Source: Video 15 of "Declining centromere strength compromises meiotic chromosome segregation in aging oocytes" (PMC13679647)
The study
The authors study how centromere proteins, including CENP-A, and spindle organisation relate to chromosome behaviour in the meiotic divisions of mouse oocytes from younger and older females. They use TRIM-Away, in which injected antibody plus TRIM21 targets a protein for degradation.

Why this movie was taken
It is the control for a partial CENP-A degradation experiment, in which oocytes from young females receive a fivefold diluted anti-CENP-A antibody (Ab2). Controls receive TRIM21 mRNA and control IgG instead. One live oocyte is filmed by confocal microscopy at 37°C. Microtubules are gray (mClover3-MAP4 microtubule-binding domain) and chromosomes magenta (H2B-mScarlet). Single panel; z-stacks every 6 min; time 0 is germinal vesicle breakdown; the printed clock runs from 0.0 to 15.2 h. Scale bar 10 µm. The treatment is not labelled in the frames and is taken from the caption; the exact mouse strain is not stated for this movie.

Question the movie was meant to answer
How do chromosomes and microtubules behave over time in a control oocyte, for comparison with partially CENP-A-depleted oocytes?

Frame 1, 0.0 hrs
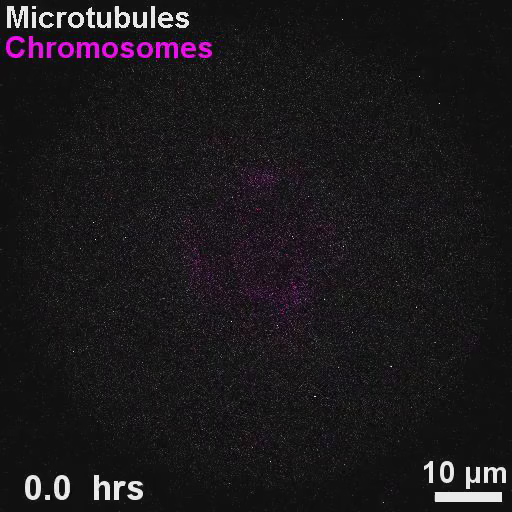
This is a fully grown mouse oocyte leaving its long prophase I arrest. At germinal vesicle breakdown, CDK1 activity dismantles the nuclear envelope and releases 20 bivalents, each a pair of homologues held together by crossovers and arm cohesion. Mouse oocytes lack centriolar centrosomes, so acentriolar microtubule-organising centres and chromatin-driven nucleation build the spindle over several hours. CENP-A nucleosomes, laid down long before and retained through the arrest, specify where kinetochores assemble and grip microtubules. In meiosis I the homologues should separate, with one set discarded in a polar body. The oocyte then arrests at metaphase II. This control carries TRIM21 but non-specific IgG, so its CENP-A should be spared, giving the baseline against which partial CENP-A loss is judged.

Here the oocyte is at the very start of that programme. H2B marks faint chromatin patches spread through a nucleus-sized region about 20–25 µm across, close to the cell centre, with one curved group probably outlining the nucleolus's former position. Individual bivalents cannot be resolved. The microtubule reporter is diffuse through the cytoplasm, with no spindle or distinct organising centre. Both signals are weak, probably because the injected reporters are still accumulating, so sparse microtubules could be missed.

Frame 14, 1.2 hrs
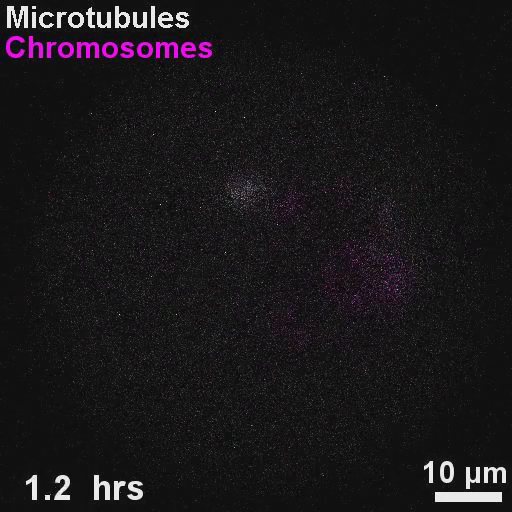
The oocyte has begun nucleating microtubules, its first step toward an acentriolar spindle. The MAP4 reporter, diffuse until about 0.8 h, gathers at two small foci by 0.9 h, about 17 µm apart and both at the margin of the chromatin region. One brightens into a compact focus about 4 µm across beside a small chromatin group. The other broadens along the main chromatin mass by 1.2 h and stays faint. The foci are probably microtubule-organising centres activated as CDK1 and other mitotic kinases rise; in mouse oocytes, PLK1 acts on these centres at meiotic resumption (PMC4319955). No bipolar array exists yet. Both signals almost vanish near 0.3 h and recover gradually, probably a focus or acquisition lapse, so weaker earlier nucleation could be missed.

The chromatin is no longer held in its original nuclear layout. Between 0.8 and 1.2 h its main mass moves roughly 10–15 µm to one side, alongside the fainter microtubule patch, with smaller groups left apart. Actin and new microtubules probably carry it. H2B still outlines a ring, clearest at 1.0 h, so perinucleolar chromatin seems to keep its arrangement after breakdown.

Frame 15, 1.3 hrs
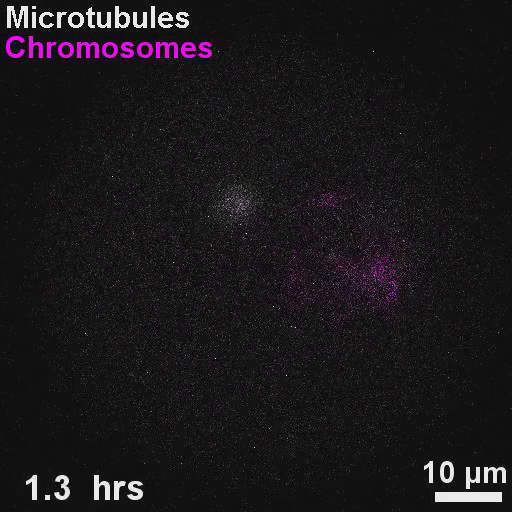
The oocyte is starting to build microtubules around its main chromatin while a separate organising centre persists. The fainter MAP4 patch beside the main mass has spread over the bright chromatin, where signal now rises clearly above the cytoplasm. This is probably nucleation near chromatin, by local organising centres, Ran-GTP effectors or both. The strong focus keeps its size of about 4 µm and shifts only 2–3 µm, which supports a real organising centre rather than a passing fluctuation. The nearest clear H2B group now lies about 13–14 µm from it, against 6–7 µm before. This weakens the idea that this focus depends on local chromatin; it is more likely a cytoplasmic organising centre nucleating on its own, which in other mouse oocytes later joins the spindle.

The chromatin is beginning to gather. The brightest mass stays close to its earlier place while its ring outline becomes hard to see, and the small groups seen apart at 1.2 h now appear nearer to it. New microtubules and actin probably draw the bivalents together. At 6 min spacing and low signal, individual groups cannot be matched with confidence, and some may have changed focus.

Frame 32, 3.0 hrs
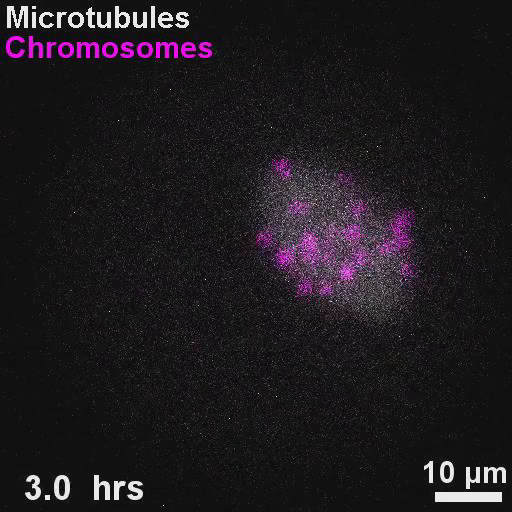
The oocyte has built a microtubule ball around its chromosomes and is starting to make it bipolar. By 1.5–1.6 h the scattered chromatin had gathered into a clump about 13–15 µm across with MAP4 signal through it. Local organising centres and chromatin Ran-GTP could both contribute; in other mouse oocytes, disturbing Ran-GTP delays the first spindle's bipolarity without preventing its assembly (PMC2556383). The cytoplasmic organising centre faded almost in place while the growing mass extended toward it. By 2.1 h it remained as a faint tail on that side, and by 2.4 h the tail had been taken in. This supports incorporation, though dispersal or loss of focus could contribute.

As the ball settled to about 20–22 µm by 2.4 h, the bivalents individualised and many moved to its edge, probably pushed outward by microtubules and carried along them by chromokinesins and lateral kinetochore contacts. Between 2.7 and 3.0 h the array lengthened to about 28 µm, with microtubules extending beyond most bivalents at both ends. Sorting of antiparallel microtubules by kinesin-5 probably drives this, as in other mouse oocytes (PMC12457643). The bivalents are still unaligned, one lying near an end; in other mouse oocytes, stable end-on attachment comes hours later.

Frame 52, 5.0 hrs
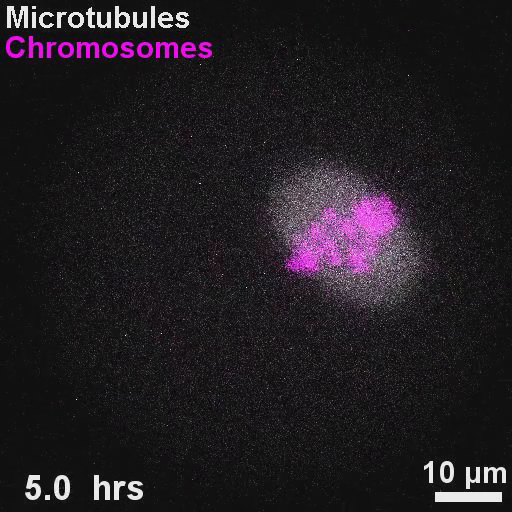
The oocyte is bringing its bivalents to the equator of a now clearly bipolar spindle, moving through prometaphase I. At 3.3 h the bivalents were still scattered, some close to one pole. By 4.0 h most had drawn into a central belt, leaving about three in one half of the spindle. These seem to have joined by 4.3 h, and the belt then narrowed to an uneven band about 19 µm across the spindle and 8–10 µm thick. Chromokinesins and CENP-E probably drove this congression through lateral contacts, before most kinetochores held stable end-on fibres. The band's raggedness suggests that biorientation is incomplete, though overlap in depth could hide individual positions.

The spindle gained order while shortening: it goes from about 31 µm at 3.1–3.5 h to about 26 µm by 5.0 h, keeping broad, blunt ends typical of acentriolar poles. Inward forces, including pulling by kinetochores on gathered bivalents, probably compact it, though some tilt in depth could contribute. It has not migrated appreciably toward the cortex. Congression of the bivalents fits the functional kinetochores expected with CENP-A spared, but does not measure CENP-A.

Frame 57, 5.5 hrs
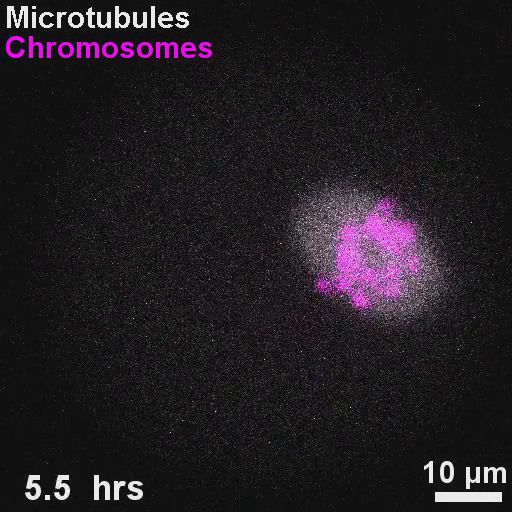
The oocyte is holding its bivalents as a ring around the spindle, with a microtubule-filled core. At 5.0 h they formed an uneven band; from 5.2 h a gap opened, and by 5.5 h the H2B signal encircles a chromosome-poor centre. In other mouse oocytes, polar ejection forces and lateral kinetochore contacts hold bivalents in such a prometaphase belt. The simplest reading is that the spindle tilted, showing the belt more obliquely, since its apparent length shortened only slightly. Some bivalents spreading along the axis could add to this, so the broader band is not evidence of lost alignment. One or two still project from the spindle's flank, and the clumps keep rearranging, so attachments are probably still being corrected.

The spindle also shifted about 4–5 µm, roughly along its long axis, with one pole leading toward the nearer cortex. This may begin actin-driven migration, though drift of the oocyte could contribute.

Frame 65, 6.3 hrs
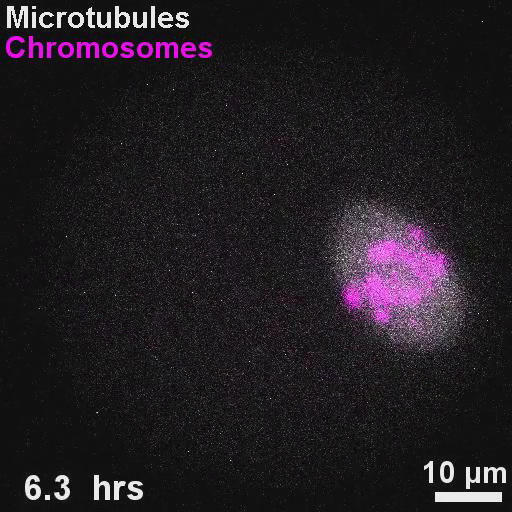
The oocyte is carrying its spindle toward the nearer cortex, an asymmetric position that would allow a small polar body. The spindle gradually moved another 5–6 µm, mainly along its long axis and with the same pole leading, while the faint cytoplasmic outline shows no comparable shift. This favours migration over drift. In other mouse oocytes, formin-2-nucleated actin and myosin drive this movement. The spindle stays near 25 µm long, so transport rather than elongation explains the advance.

The bivalents remain in an equatorial belt but keep rearranging. The ring's centre fills in by 5.8–6.0 h, then reopens by 6.2–6.3 h, which supports changing tilt as the main cause, though bivalent movement could contribute. Two or three bivalents stand clear of the flank around 5.9 h; by 6.2 h they lie closer to the mass, yet some still protrude at 6.3 h. Attachments are probably still maturing, and no homologue separation is visible.

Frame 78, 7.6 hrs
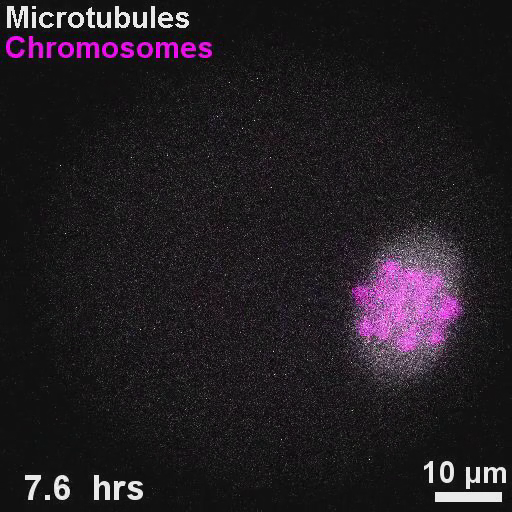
The oocyte is now turning its spindle near the cortex more than carrying it farther out, while its bivalents remain unsegregated. The long axis swings roughly 55° in the plane of view, from pointing obliquely outward at 6.3 h to lying nearly parallel to the nearby cortex, with more than half of the turn coming after 7.3 h. The spindle's centre moves only about 4–5 µm, mostly along that cortex, so the earlier advance has slowed. Uneven actomyosin forces on the spindle probably turn it, though rolling of the whole oocyte could contribute.

The spindle's apparent length falls from about 25 to 22–23 µm as the bivalents open into a broad, lobed disc about 16 µm across, which fits further tilt in depth better than scattering of the belt. Microtubule signal still shows between two rows of bivalents at 7.2 h, but the gap closes by 7.4 h. A flank bivalent that stood apart at 6.7 h lies closer to the mass by 6.9 h, probably still adjusting its attachments. No homologue separation is visible, suggesting cohesion is intact and APC/C not yet fully active.

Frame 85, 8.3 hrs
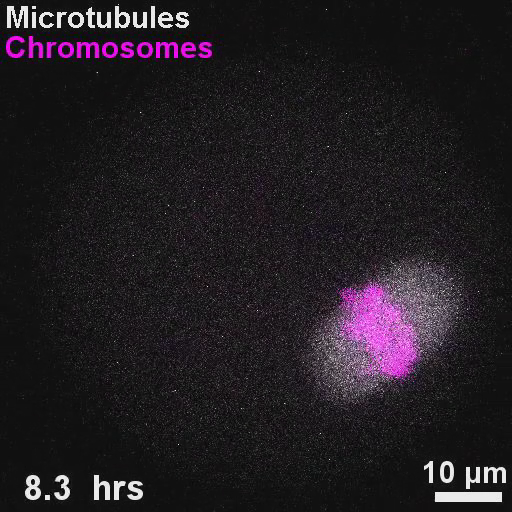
The oocyte has swung its spindle back into side view, revealing that the bivalents are gathered in a compact equatorial plate close to metaphase I. As the apparent spindle length recovers from about 23 to 25 µm, the broad disc narrows to a band about 16 µm long and 7–9 µm thick. This reciprocal change supports the earlier reading of tilt, with some real tightening of the plate likely too. The axis also turns roughly 30–35° in plane, mostly by 8.1 h, probably through uneven actomyosin forces, though rolling of the oocyte could contribute. The spindle shifts about 5 µm, mostly along the cortex rather than toward it, and is not yet pointing outward.

Bivalents standing apart at the plate's inner edge at 7.8–7.9 h lie closer to it by 8.1 h, though a small projection remains at 8.3 h. Microtubules flank both sides of a single plate and no homologue sets part, so anaphase I has not visibly begun.

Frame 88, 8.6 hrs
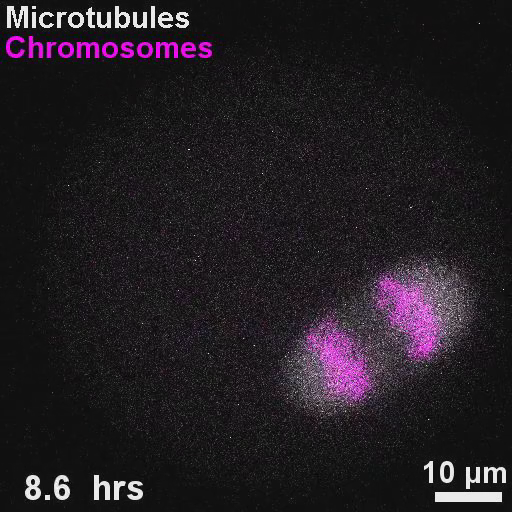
The oocyte has entered anaphase I, pulling its homologues into two sets. The equatorial plate first tightened, losing 1–2 µm of thickness by 8.5 h and taking in most of the projecting chromatin. By 8.6 h the two H2B masses are about 12–13 µm apart, centre to centre. Onset therefore falls within one 6 min interval, and the fast separation suggests near-synchronous loss of arm cohesion. APC/C activation probably freed separase to cleave arm REC8, while shugoshin-2–PP2A protected centromeric cohesion.

The spindle lengthens at the same time by about 6 µm, from 24 to 30 µm, while each set comes about 3–4 µm closer to its pole. Pole separation by antiparallel sliding and poleward movement of the chromosomes therefore contribute about equally, so anaphase A and B overlap here, unless lessening tilt exaggerates the lengthening. MAP4 signal is stronger around the two sets than in the midzone. No lagging chromosome is clear, though blur and the 6 min gap could hide one. The outer set lies closer to the cortex, but the axis remains oblique and no polar body has formed.

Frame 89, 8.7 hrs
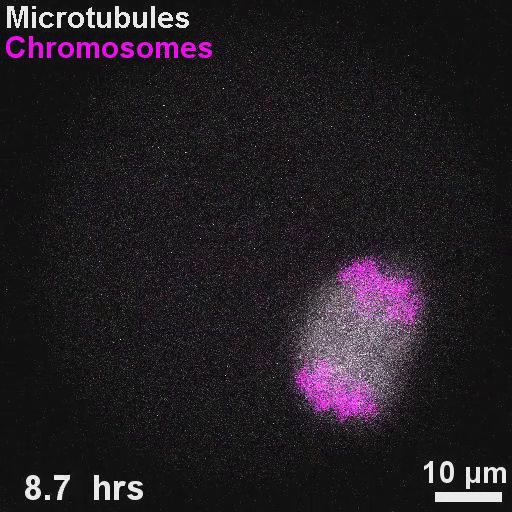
The oocyte has carried its homologues to the ends of the anaphase I spindle and is reorganising the microtubules between them. Within about 6 min, the H2B sets move from 12–13 to about 16 µm apart. MAP4 signal largely disappears beyond the chromosomes and strengthens between them, while total apparent spindle length falls from about 30 to 24 µm. Poleward movement therefore dominates in this step, as kinetochore fibres shorten and polar microtubules probably disassemble. Falling CDK1 activity would let PRC1 and kinesins bundle antiparallel microtubules into a central spindle, which later guides cytokinesis. Tilt could contribute to the shortening. No chromosome is clearly left in the midzone; a faint inward bulge on one set may be trailing or overlapping chromatin.

The axis turns roughly 30°, leaving the spindle still largely parallel to the cortex, but the other set is now about 5 µm the nearer to it. The earlier outer position was thus temporary and does not reveal which set will be expelled. No polar body protrudes yet.

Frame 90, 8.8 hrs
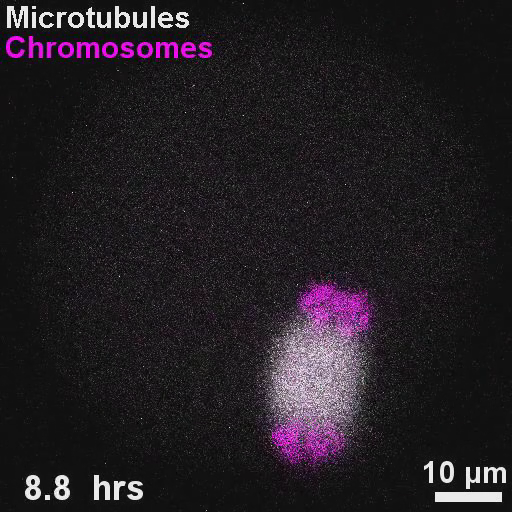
The oocyte is now driving its separated homologues apart mainly by elongating the central spindle, the anaphase B phase, and moving the whole spindle fast. The H2B sets move from about 16 to 20 µm apart, and because they already sat at the spindle's ends, shortening kinetochore fibres can no longer explain most of the gain. Antiparallel sliding by kinesins is the likely motor, though lessening tilt could add to it. MAP4 signal between the sets brightens and narrows from about 17 to 14 µm, as expected if PRC1-type bundling continues. Each set also draws in, from about 14 to 11–12 µm across, and no chromosome is clearly left between them.

The spindle's midpoint shifts about 7 µm in this one interval, against less than 1 µm per interval before anaphase, and it swings from nearly parallel to the cortex to a more outward-pointing position. In other mouse oocytes, CDK1 inactivation triggers formin-dependent actin that propels the anaphase spindle into the cortex (PMC6168559); rolling of the oocyte could contribute here. The nearer set now sits at the oocyte's outline while its partner lies deeper, making it the probable polar body set. No furrow is visible yet.

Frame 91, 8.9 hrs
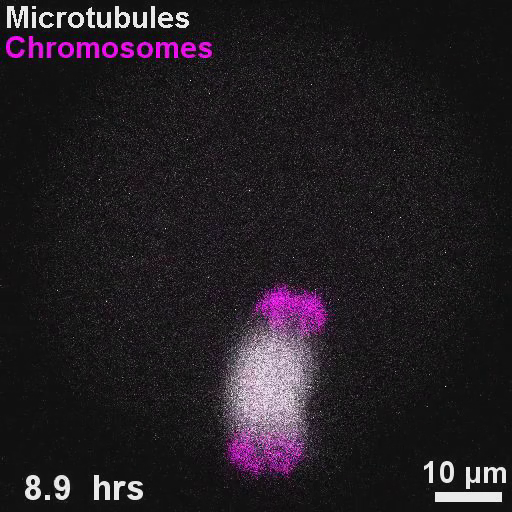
The oocyte is slowing its anaphase B elongation and pushing the leading end of the spindle into the cortex. The H2B sets separate by only about 1 µm more, to roughly 21 µm, after the 3–4 µm gain just before. The outer set's chromatin reaches about 2–3 µm past the rounded outline formed by the rest of the oocyte, so a shallow bulge is probably rising over it. In other mouse oocytes, such a protrusion forms as the anaphase spindle migrates into the membrane (PMC6168559). The inner set sits about 3 µm deeper as the axis turns outward. MAP4 signal between the sets narrows slightly, to about 13 µm, and brightens a little, so the central spindle is probably still being bundled while sliding slows.

The whole spindle shifts another 6 µm along the cortex with little change in its own angle, yet this brings its axis to within about 20° of the oocyte's radius. Cortical actomyosin flow could carry it, though rolling of the oocyte in depth could contribute. The outer set remains the likely polar body set. No chromosome clearly lags and no midzone pinch shows, though membrane is unlabelled.

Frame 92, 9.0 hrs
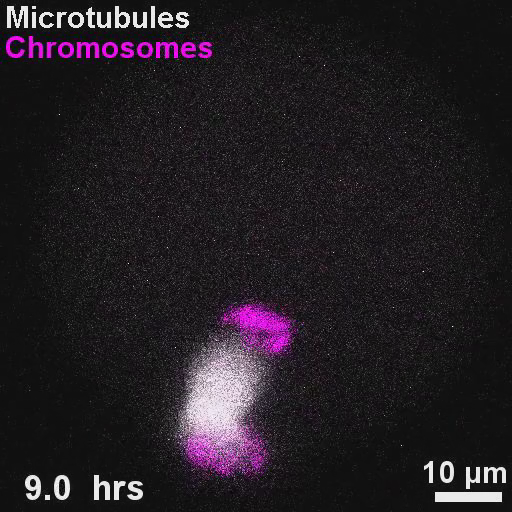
The oocyte has stopped elongating its anaphase spindle and is compacting the central spindle, probably as cytokinesis begins around a rising polar body. The H2B sets come back from about 21 to 19 µm apart, mainly because the inner set moves 1–2 µm toward the cortex while the outer set stays at the edge. Renewed tilt could contribute to this shortening. The outer chromatin still lies about 2 µm past the rounded outline of the rest of the oocyte, and the diffuse reporter marks a low bulge around it.

MAP4 signal between the sets narrows from about 13 to 10–11 µm, brightens most in the half nearer the outer set, and bows to one side. An indentation appears on the concave flank, close to the outer set. In other mouse oocytes, a RhoA-driven actomyosin ring squeezes the midzone bundle here, so a furrow entering from one side may be bending it. Without a membrane marker, uneven bundling or tilt remains possible.

The whole spindle also slides another 5–6 µm along the cortex, now pointing nearly straight outward. No chromosome clearly lags between the sets.

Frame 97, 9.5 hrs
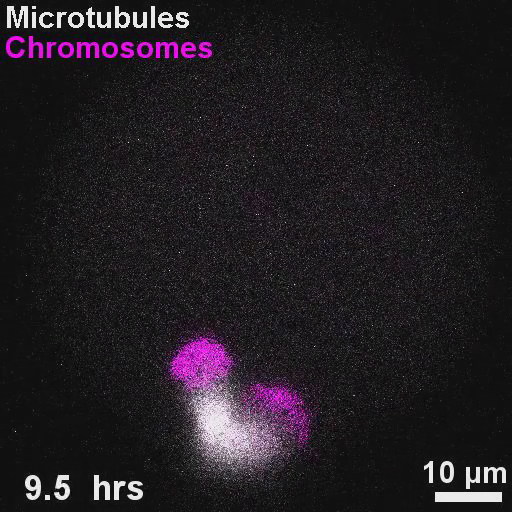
The oocyte is protruding its first polar body and folding its late anaphase/telophase spindle inside it. By 9.1–9.3 h the end of the MAP4 bundle reaches about 3–4 µm past the rounded outline of the rest of the oocyte, in a narrow bulge with shoulders that the diffuse reporter fills. The outer set slides round the flank of the bundle, toward the indentation noted at 9.0 h. By 9.3 h the bundle is L-shaped, and by 9.5 h the outer set lies beside its bend, while the bend itself occupies the bulge. The H2B sets therefore come from about 19 to 14 µm apart as the structure bends, without the bundle itself having to shorten that much.

The bundle also narrows beside the inner set, from about 10 to 6–7 µm, and stays brightest between that set and the bend. This fits a RhoA-driven ring compressing the central spindle, with one-sided ingression or a polar body tipping under the zona folding it. Two other control oocytes of this study fold their late anaphase bundles similarly, so bending is not peculiar to this cell. Rotation in depth could exaggerate the angle, and no membrane marker proves closure.

The inner set rounds to about 9 µm, through clustering or a changed viewing angle. No chromosome clearly trails between the sets.

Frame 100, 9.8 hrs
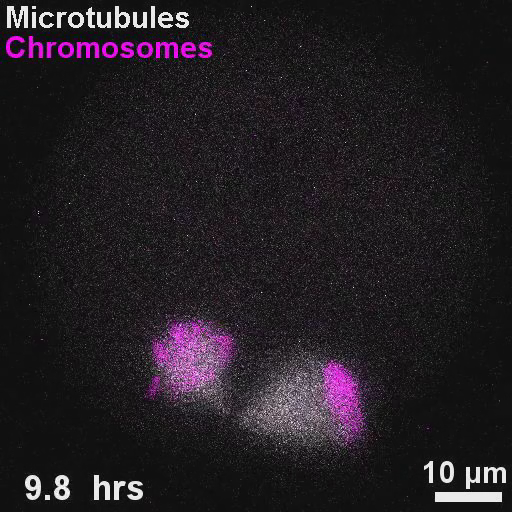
The oocyte is pinching its central spindle in two, the clearest sign so far of cytokinesis. The MAP4 bundle is still bent and continuous at 9.6 h, narrows to a bright neck by 9.7 h, and by 9.8 h is two tapering arrays meeting at a dark gap. A closing actomyosin ring probably compressed it. The gap could be microtubule loss or a dense midbody that excludes the reporter, so abscission is unproven. The arrays also dim, suggesting bundled microtubules are disassembling.

The fold opens as this happens, and the H2B sets move from about 14 to 24 µm apart, mostly after 9.6 h, through unbending or rotation more than sliding. The outer set is now a flat plate on a broad microtubule cone; the inner set loosens to about 12 µm with MAP4 signal through it. A small H2B piece stands off the inner set's flank, outside the midzone, so it is not an obvious laggard.

The outer set can be followed from the bulge to the plate, and the oocyte's outline still swells slightly on that side, so it remains the likely polar body set. The bulge looks flatter, probably because the polar body has tipped against the oocyte, and no membrane is labelled.

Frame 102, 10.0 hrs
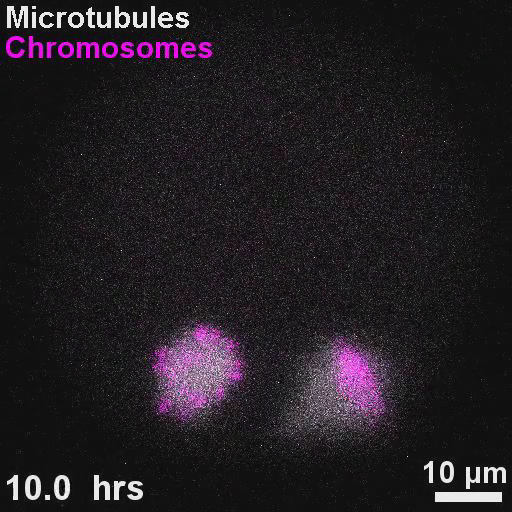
The oocyte is passing from telophase I toward meiosis II, with the two chromosome sets now behaving very differently. One set opens out around a rounded MAP4 ball about 13–15 µm across, with distinct H2B clumps spaced around its edge. This resembles the first spindle's early ball stage, so CDK1 is probably rising again and Ran-GTP driving fresh nucleation around dyads that stay condensed. A tilted, end-on view of a ring could exaggerate the change. The small outlying piece now sits at the ball's margin, so it was probably a dyad taking up a peripheral position.

The other set remains a slanted plate on a fading microtubule cone, as expected if anaphase microtubules are disassembling without replacement. The cones no longer meet: the first loses its tapering tail by 9.9 h, and the gap reaches about 5–6 µm, though the sets stay roughly 24 µm apart. This favours microtubule loss over a dense midbody, but does not prove abscission. The ball is probably the egg's set and the plate the polar body's, pending a membrane boundary.

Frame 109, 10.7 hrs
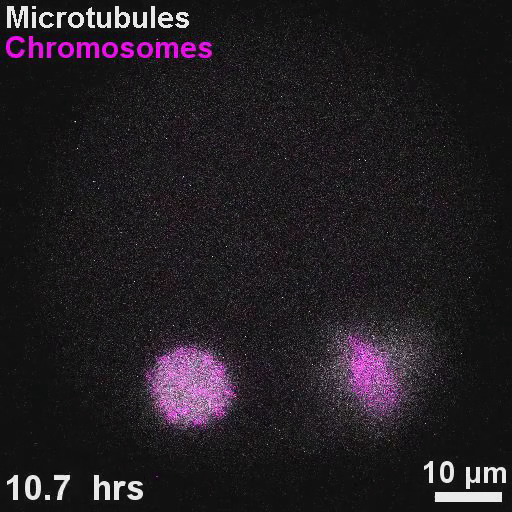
The oocyte is clearing its last anaphase microtubules, while the set likely to be its own keeps a dense array and the polar body's array loosens. The plate's inner cone fades by 10.3 h, and MAP4 signal then lies on both faces of the plate. Its total falls by about a seventh from 10.0 to 10.7 h while it spreads slightly and its peak dims, so it looks more like a loosening array than a growing spindle. In the other control oocytes of this study, polar body chromatin also keeps microtubules for hours, so their presence does not make this the egg's set. The plate descends from the set carried in the bulge, which keeps it the probable polar body set.

The other set stays a MAP4-rich ball about 12–14 µm across. Its dyads go from mostly rim positions to cover the whole disc by about 10.3 h, when a projecting dyad is also drawn in. Dyads spread over the ball's surface, or a plate seen face-on, would both look like this.

The sets drift from about 24 to 27 µm apart with no microtubule bridge visible, which fits completed midzone disassembly. Without a membrane marker, abscission remains unproven.

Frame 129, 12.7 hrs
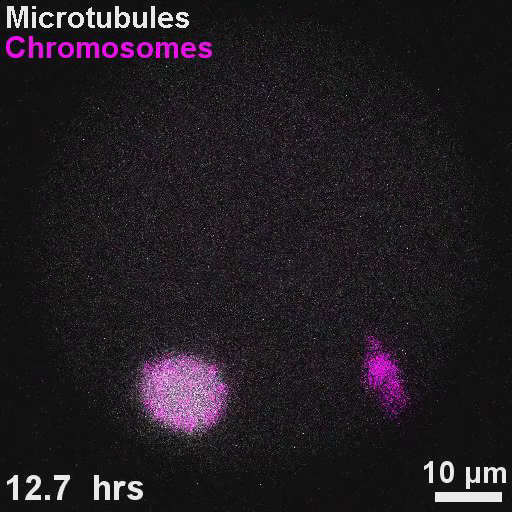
The oocyte keeps a microtubule array around only one chromosome set, which now looks clearly like the egg's meiosis II set, because its polar body abruptly loses its MAP4 signal. From 10.9 to 11.1 h the signal around the plate spreads into an even disc about 20–24 µm across, with a sharp edge, while most of its total is kept. This is what microtubules depolymerising inside a closed cell would produce, and it reveals the polar body's own outline. By 11.2 h, one interval later, the whole disc is gone, leaving bare H2B chromatin. Rupture or sudden leakage of the polar body is the simplest explanation, since microtubule loss alone would leave the diffuse reporter behind. Two other control oocytes of this study keep polar body microtubules for hours, so a small cytoplasm does not by itself prevent it.

The retained set stays MAP4-rich and about 11–13 µm across, its dyads shifting between rim and interior. Another control's array turns bipolar in side view about two hours after division, so this roundness may mean a spindle seen end-on, though delayed bipolarisation is possible. The sets drift from about 27 to 30 µm apart, with no bridge or new division.

